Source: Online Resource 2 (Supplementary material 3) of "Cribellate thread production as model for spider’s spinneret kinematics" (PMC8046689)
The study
The authors describe how the spinnerets, the small segmented silk-bearing appendages on the abdomen, move in the cribellate grey house spider Badumna longinqua. They film free movements in restrained spiders and movements during capture thread production.

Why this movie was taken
It belongs to the basic description of spinneret mobility, outside thread production. The text cites it for the posterior lateral spinnerets, each made of a long basal segment and a tapered terminal segment that bears spigots (silk outlets). The spider was anaesthetised with diethyl ether and its body and legs were immobilised with fine pins. It was filmed with a Keyence high-speed microscope in ordinary colour, with no fluorescent markers, in a single panel. Recordings of this kind were made at 60-250 frames per second; the rate of this file and its playback speed are not stated. Printed scale bar 500 µm. No label says which spinneret is which, and the paper does not identify the bright white spot.

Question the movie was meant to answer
How do the posterior lateral spinnerets and their segments move, in which directions and how far?

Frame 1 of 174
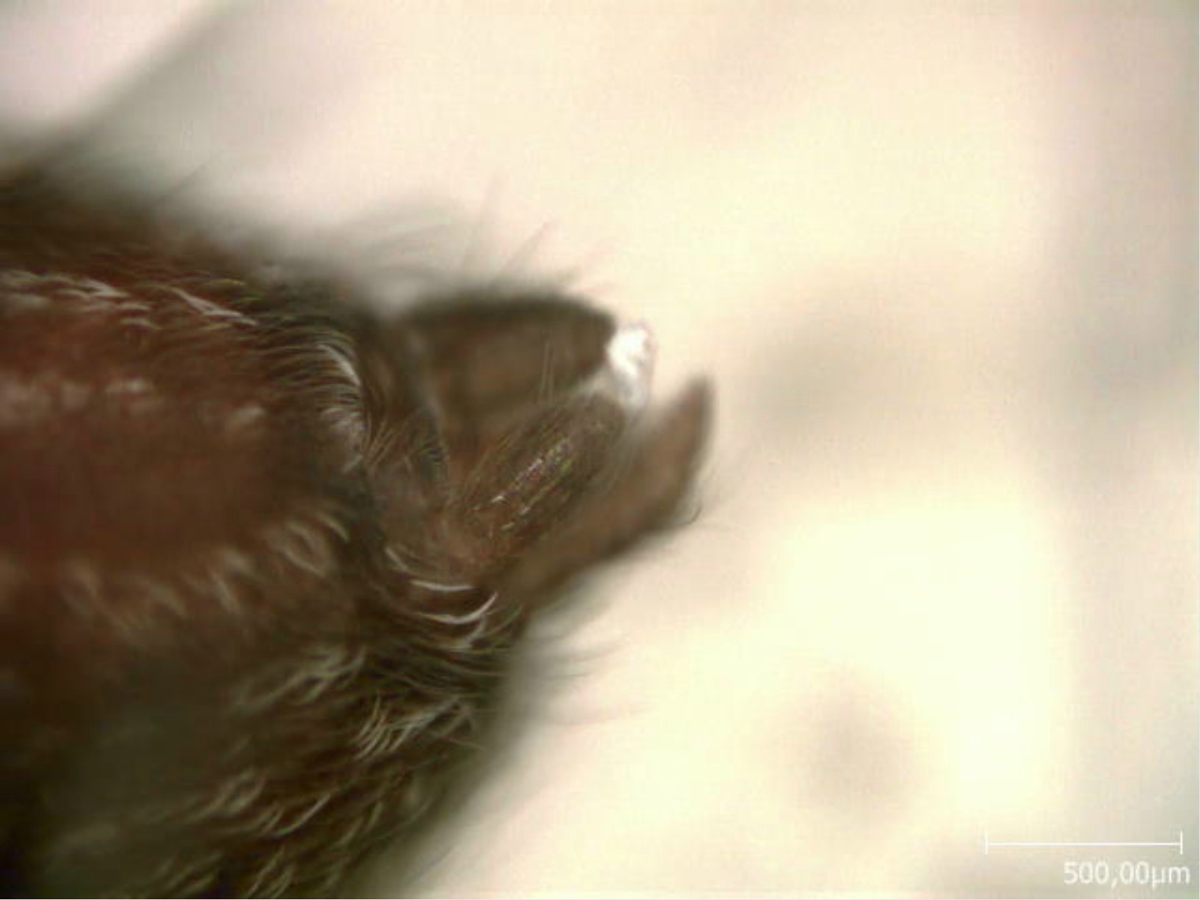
The spinnerets at the rear of this spider's abdomen are held close together, their tips converging, in what looks like a folded resting posture. Each is a movable appendage of hardened cuticle segments joined by flexible membrane, and ducts from abdominal silk glands run through it to the spigots. In spiders generally, muscles from the abdominal wall and within the spinneret tilt and turn it, while haemolymph pressure probably helps extend it. Such mobility lets the animal place and combine fibres, and in cribellate spiders the posterior lateral pair helps assemble the capture thread. Here the body is pinned and no thread is being made, so the movie tests what the joints can do on their own.

Three appendages are visible: a broad, blunt one, a bristly one in focus between its neighbours, and a longer one, roughly 0.7 mm, that tapers and bends inward at its tip. The taper and bend suggest a posterior lateral spinneret with its terminal segment flexed, but a single still cannot settle that identity. White material sits where the tips meet; it could be silk or excreta. One frame cannot show whether the ether still suppresses movement.

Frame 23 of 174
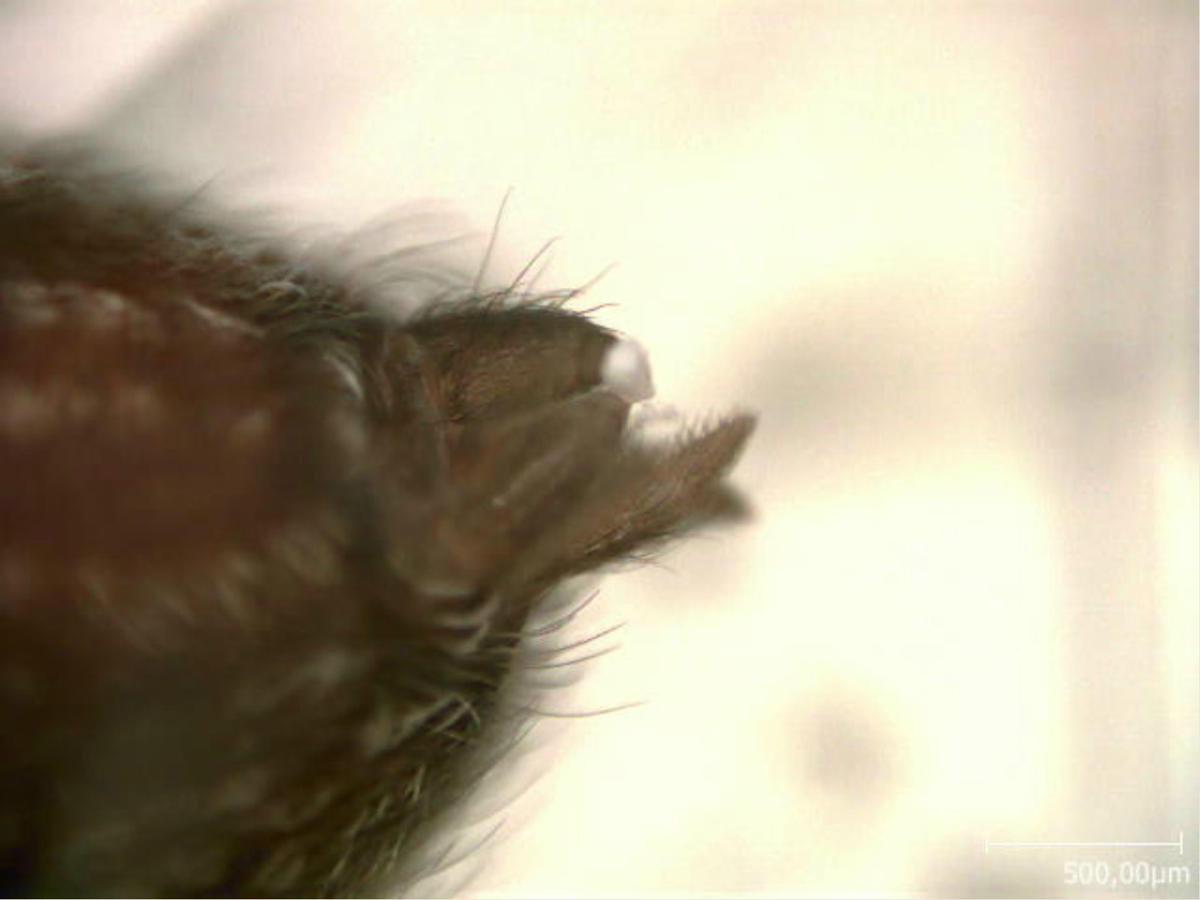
The spinnerets are moving actively, so the ether is not fully suppressing their motor control. The long spinneret seen first stays bent inward, and between frames 5 and 8 a second tapered spinneret swings out from behind it to point straight rearward. These two are probably the left and right posterior lateral spinnerets, one hidden behind the other at the start. Meanwhile the blunt spinneret dips toward them and then lifts back by frame 12, uncovering the bent tip of the near one again beside the straight tip of the far one.

The pair changes little until frame 20. By frame 23 both tips then swing about 0.17 mm toward the near side, and the near terminal segment straightens, so the far tip now projects beyond its partner's outer edge. One spinneret extending while its partner stays flexed suggests separately controlled muscles rather than one shared pressure-driven extension, though pressure could still assist. The white material travels with the blunt spinneret's tip, so it is probably stuck there. The sharper bristles at the end reflect a focus change.

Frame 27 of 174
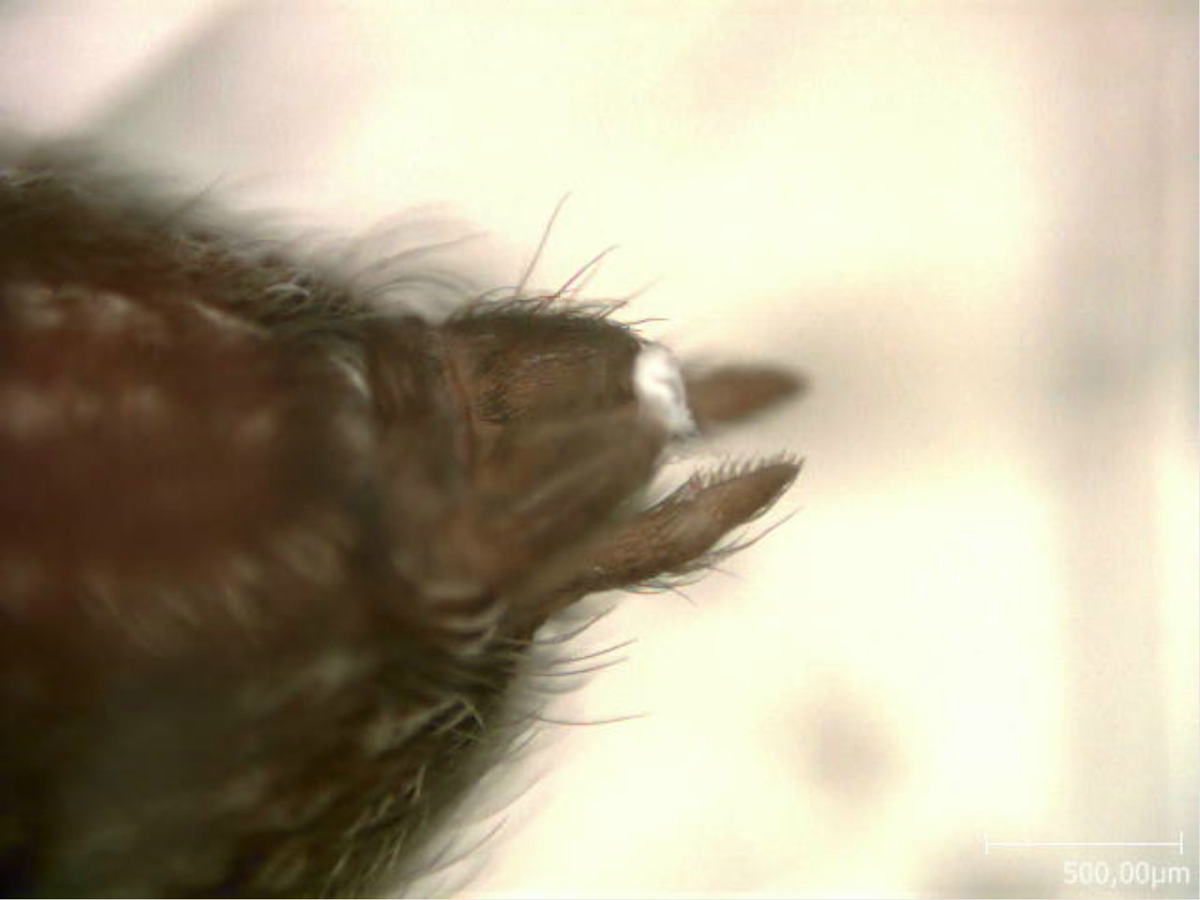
The two tapered spinnerets uncross and spread apart, showing that left and right can move in opposite directions. The out-of-focus far one starts with its tip crossed beyond the outer edge of its partner, sweeps behind it within one or two frames, then drifts more slowly to the opposite side, ending about 0.2 mm away. The near one straightens from its bent pose and swings the other way, exposing a row of short projections along its inner edge, probably spigots on the terminal segment. This strengthens the identification as a posterior lateral pair.

The blunt spinneret and its basal fold also shift rearward by nearly 0.1 mm while the abdominal hairs stay put, so the group protrudes as well as pivots. Rising haemolymph pressure could explain the shared protrusion, but opposite swings probably need separate muscle control. The white material still rides on the blunt tip, and no thread is clearly drawn between the separating spinnerets.

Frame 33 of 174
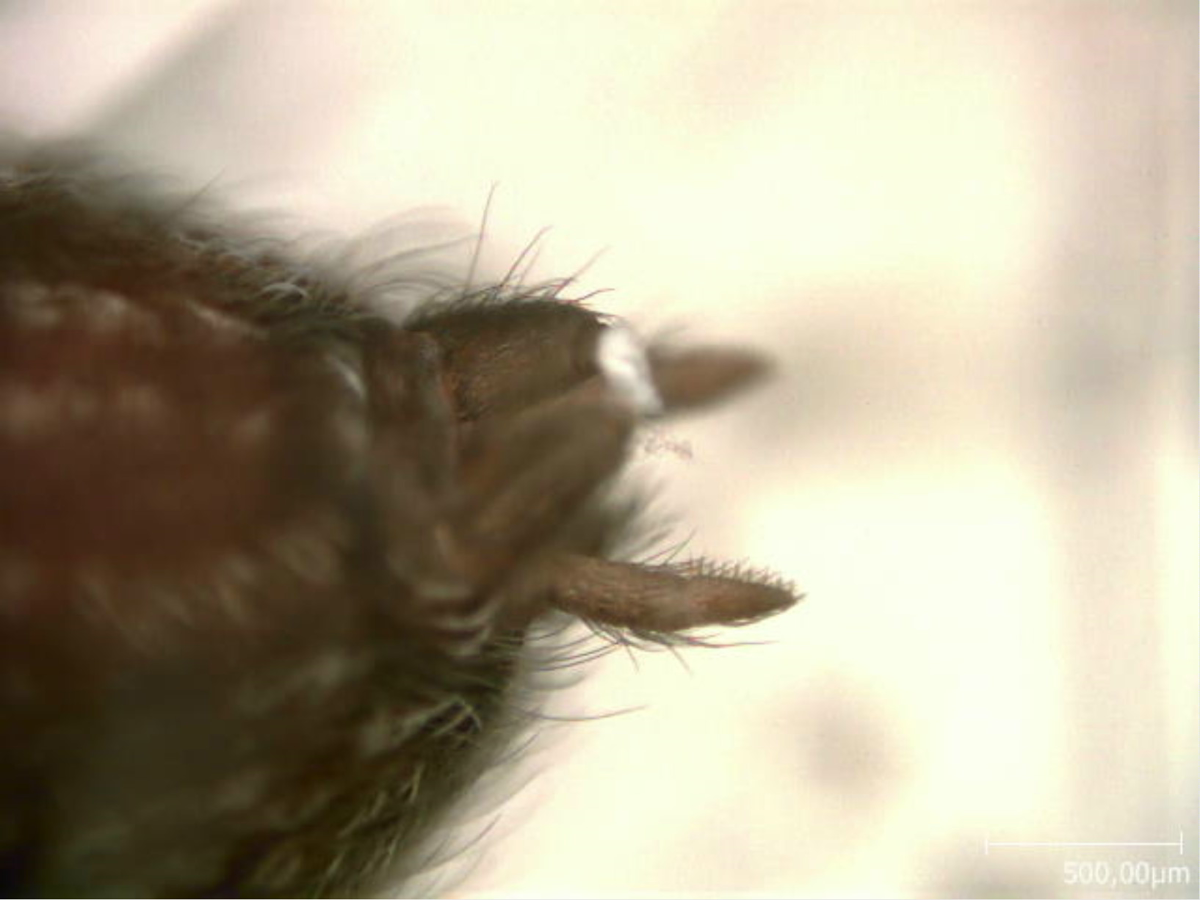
The near posterior lateral spinneret makes small swings back and forth, then abducts sharply away from its partner. Its tip eases outward by frame 29, returns inward by frame 31, and after frame 32 jumps about 0.35 mm within one frame interval. The whole visible shaft rotates by roughly 30–35°, while the terminal segment stays slightly bent inward, so the swing probably comes mainly from the basal joint, with the spigot-bearing edge still facing the midline.

The blunt spinneret's tip withdraws about 0.13 mm between frames 30 and 32, while the near one is swinging inward, undoing its earlier protrusion. During the outward jump itself the blunt tip re-extends about 0.06 mm, whereas the far tapered one draws in slightly. Such different movements in the same interval fit local muscles better than a shared pressure rise, though pressure could still assist. The outward swing uncovers a blurred bristly structure, perhaps another spinneret. A fine wisp beside the white material may be silk, but it does not span the widening gap.

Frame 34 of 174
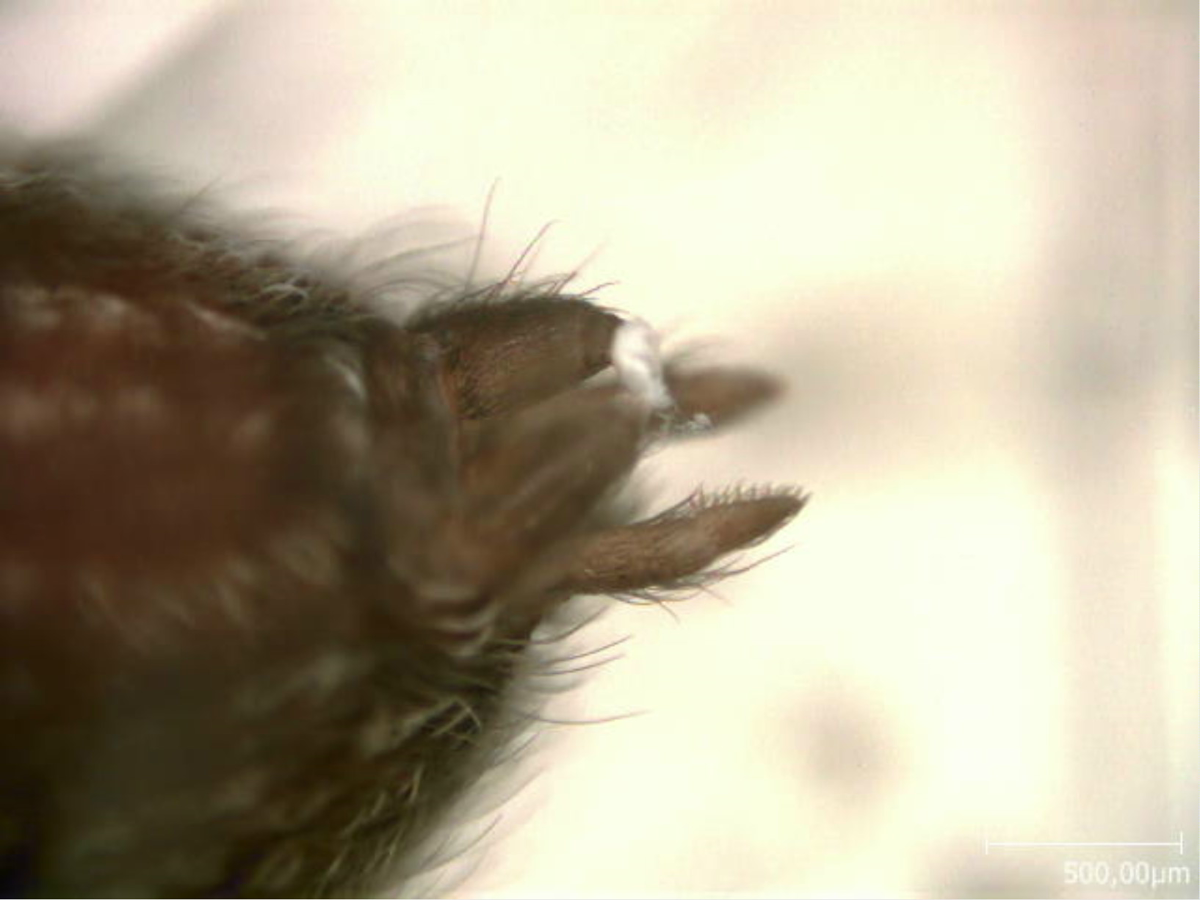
The near posterior lateral spinneret adducts again, reversing most of the outward swing it made one frame interval earlier. Its tip returns about 0.26 mm toward the midline and the shaft rotates by roughly 20–25°. The slight bend between basal and terminal segments changes little, so the basal joint again seems to do most of the work. The far tapered spinneret also comes inward, but only by about 0.05 mm, so the gap between the tips roughly halves from nearly 0.6 mm: the pair now converges, unequally.

At the same time the blunt spinneret and its neighbours shift rearward by about 0.04 mm while the abdominal hairs stay put, so the group protrudes slightly again. Such a quick reversal could come from antagonistic muscles or from elastic recoil of the joint membrane as abductors relax; pressure may add the small protrusion. The wisp stays beside the white material, and no thread visibly bridges the spinnerets.

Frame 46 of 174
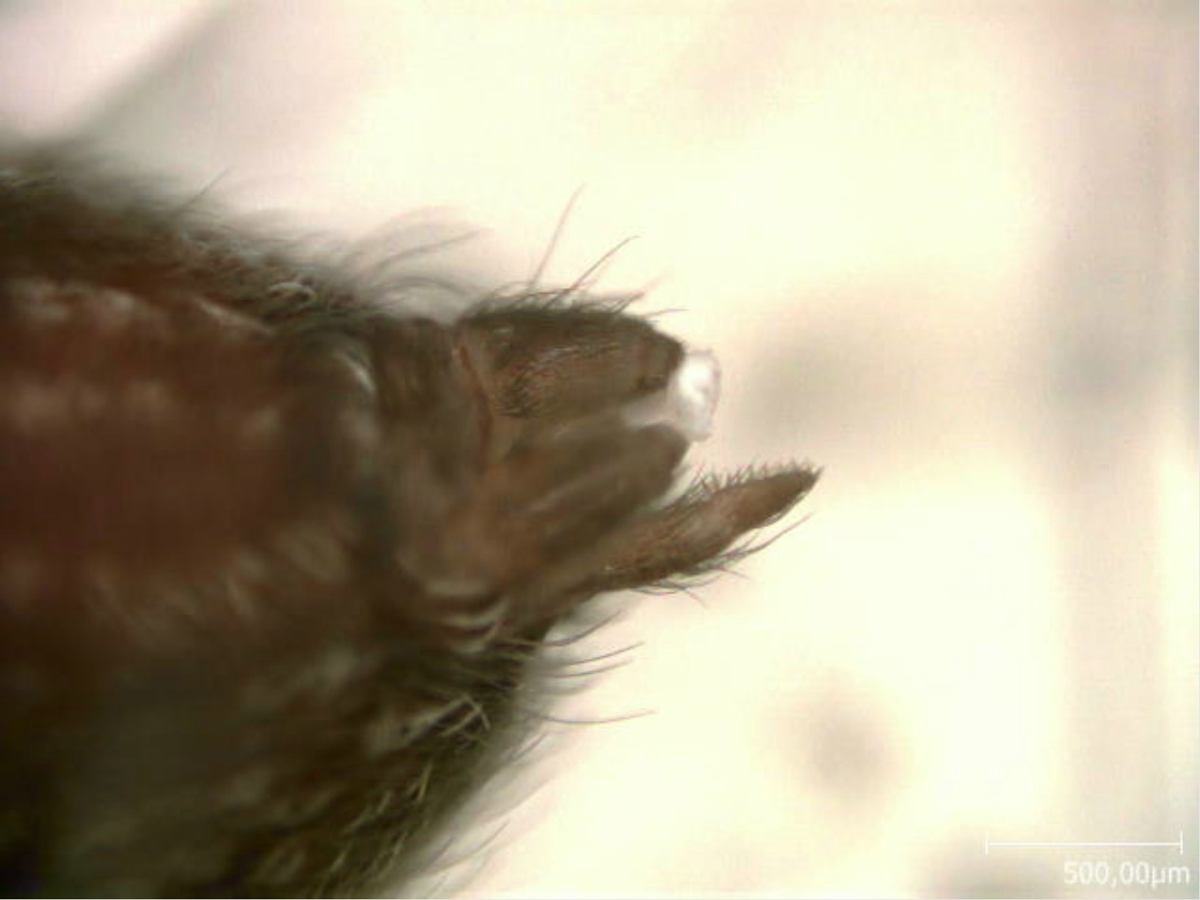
The far posterior lateral spinneret now does most of the moving while its partner keeps nearly the same angle, so each side can be driven on its own. The far one swings in and out repeatedly: its tip flicks outward by frame 36, inward about 0.13 mm at frame 37, outward again by frame 39, and inward once more until it lies behind the near terminal segment at frames 41 and 42. It then swings back by roughly 0.3 mm within two frames, and by frame 46 it has withdrawn out of sight, probably behind the blunt spinneret. The near tip, after a small inward swing by frame 35, advances by only about 0.07 mm overall. Such quick reversals suggest alternating bursts in opposing muscles, with elastic recoil possibly helping the returns.

Meanwhile the blunt spinneret's tip protrudes gradually by about 0.17 mm, roughly twice as far as its basal fold, and dips toward the midline, so it probably extends or tilts by itself while rising pressure may add to the shared protrusion. The white material moves with it, but its wisp, seen lying across the far spinneret until frame 40, is lost from view by frame 46. It may have been folded in or hidden; no thread is visibly drawn out.

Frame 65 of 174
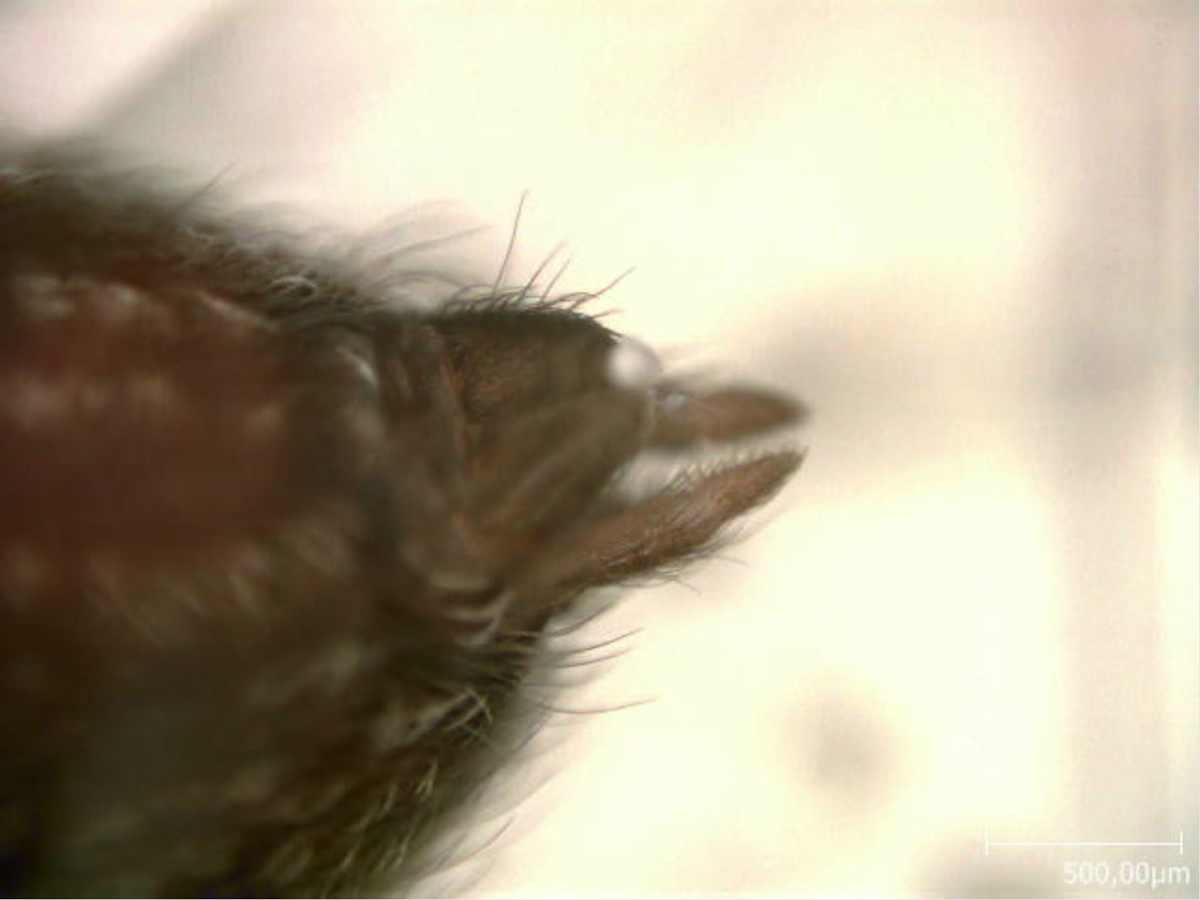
The spinnerets hold a spread posture, then both posterior lateral spinnerets adduct, one after the other, while the blunt spinneret pulls in. By frame 49 the far one's terminal segment shows beyond the blunt spinneret, confirming that it had been hidden there. From then to frame 62 the tips stay about 0.35 mm apart with little movement, so some muscle tone probably maintains this pose, although passive joint stiffness could do so too.

After frame 63 the near spinneret moves first, its tip travelling about 0.16 mm inward and back toward the abdomen in one frame interval. The far tip makes most of its inward swing, about 0.14 mm, in the next interval, while the near one re-extends slightly. The gap narrows to about 0.1 mm. The two sides therefore converge in close succession rather than in step. The blunt spinneret's tip withdraws about 0.2 mm, more than its basal fold and mostly in the same interval as the near one's stroke, and blurs, so it probably also tilts out of the focal plane. Shared retraction of the blunt and near spinnerets suggests coordinated muscle contraction, perhaps with falling haemolymph pressure.

The wisp reappears by frame 49, so it had been hidden or folded; no thread is visibly drawn out.

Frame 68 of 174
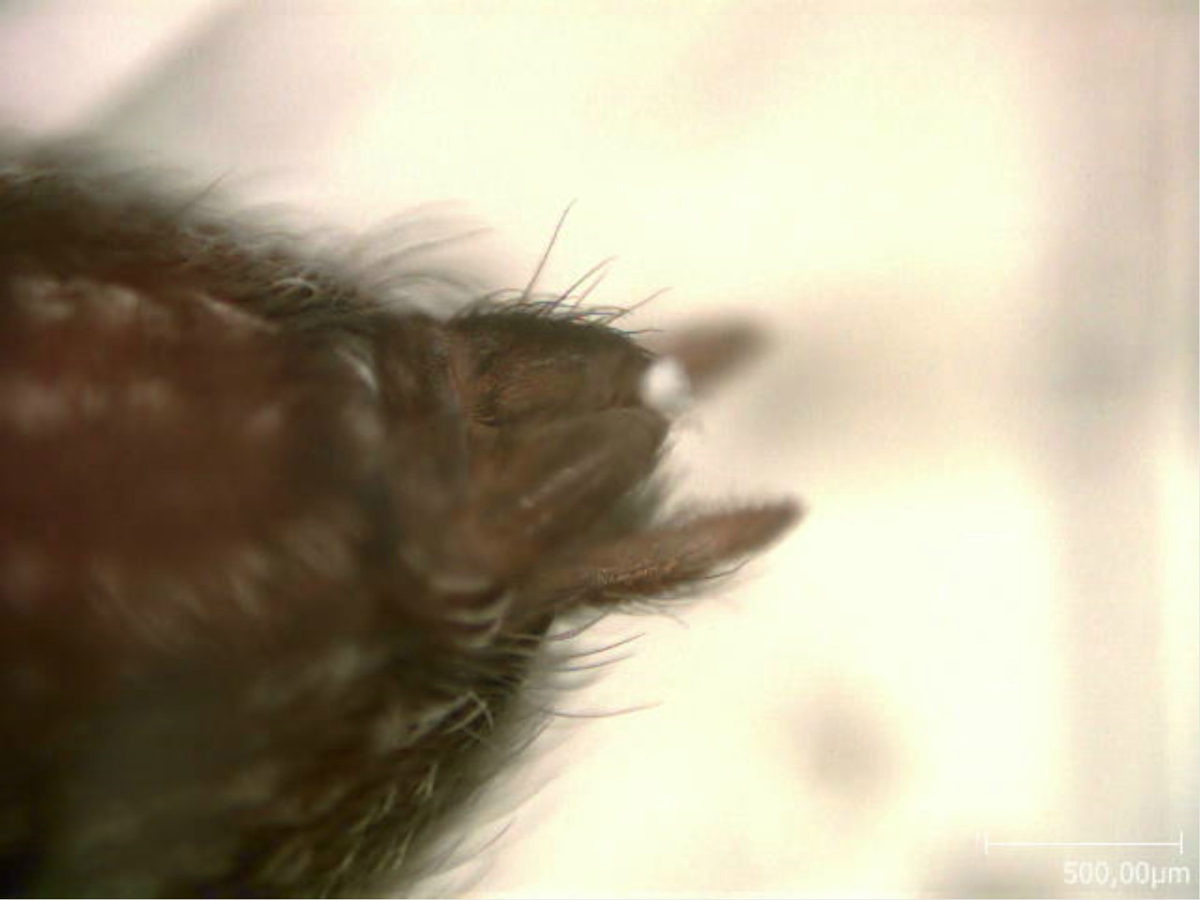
The posterior lateral spinnerets abduct again, reversing the inward swings just described, once more in sequence but now with the far one leading. The far one covers most of its roughly 0.23 mm outward and slightly retracted path by frame 67. The near one barely moves until frame 66, then swings out about 0.14 mm, fastest in the last interval. The gap between tips widens from about 0.1 to nearly 0.5 mm. This staggered start suggests separate timing of each side's abductors, although unequal passive recoil after adductor relaxation could also contribute.

The near shaft rotates by only about 10–12° without an obvious new bend between segments, so its basal joint probably does most of the work. Meanwhile the blunt spinneret's tip protrudes by about 0.1 mm while its basal fold shifts much less, so it extends or tilts back rather than simply being pushed out whole; pressure may assist. The wisp stays with the white material and bridges no widening gap.

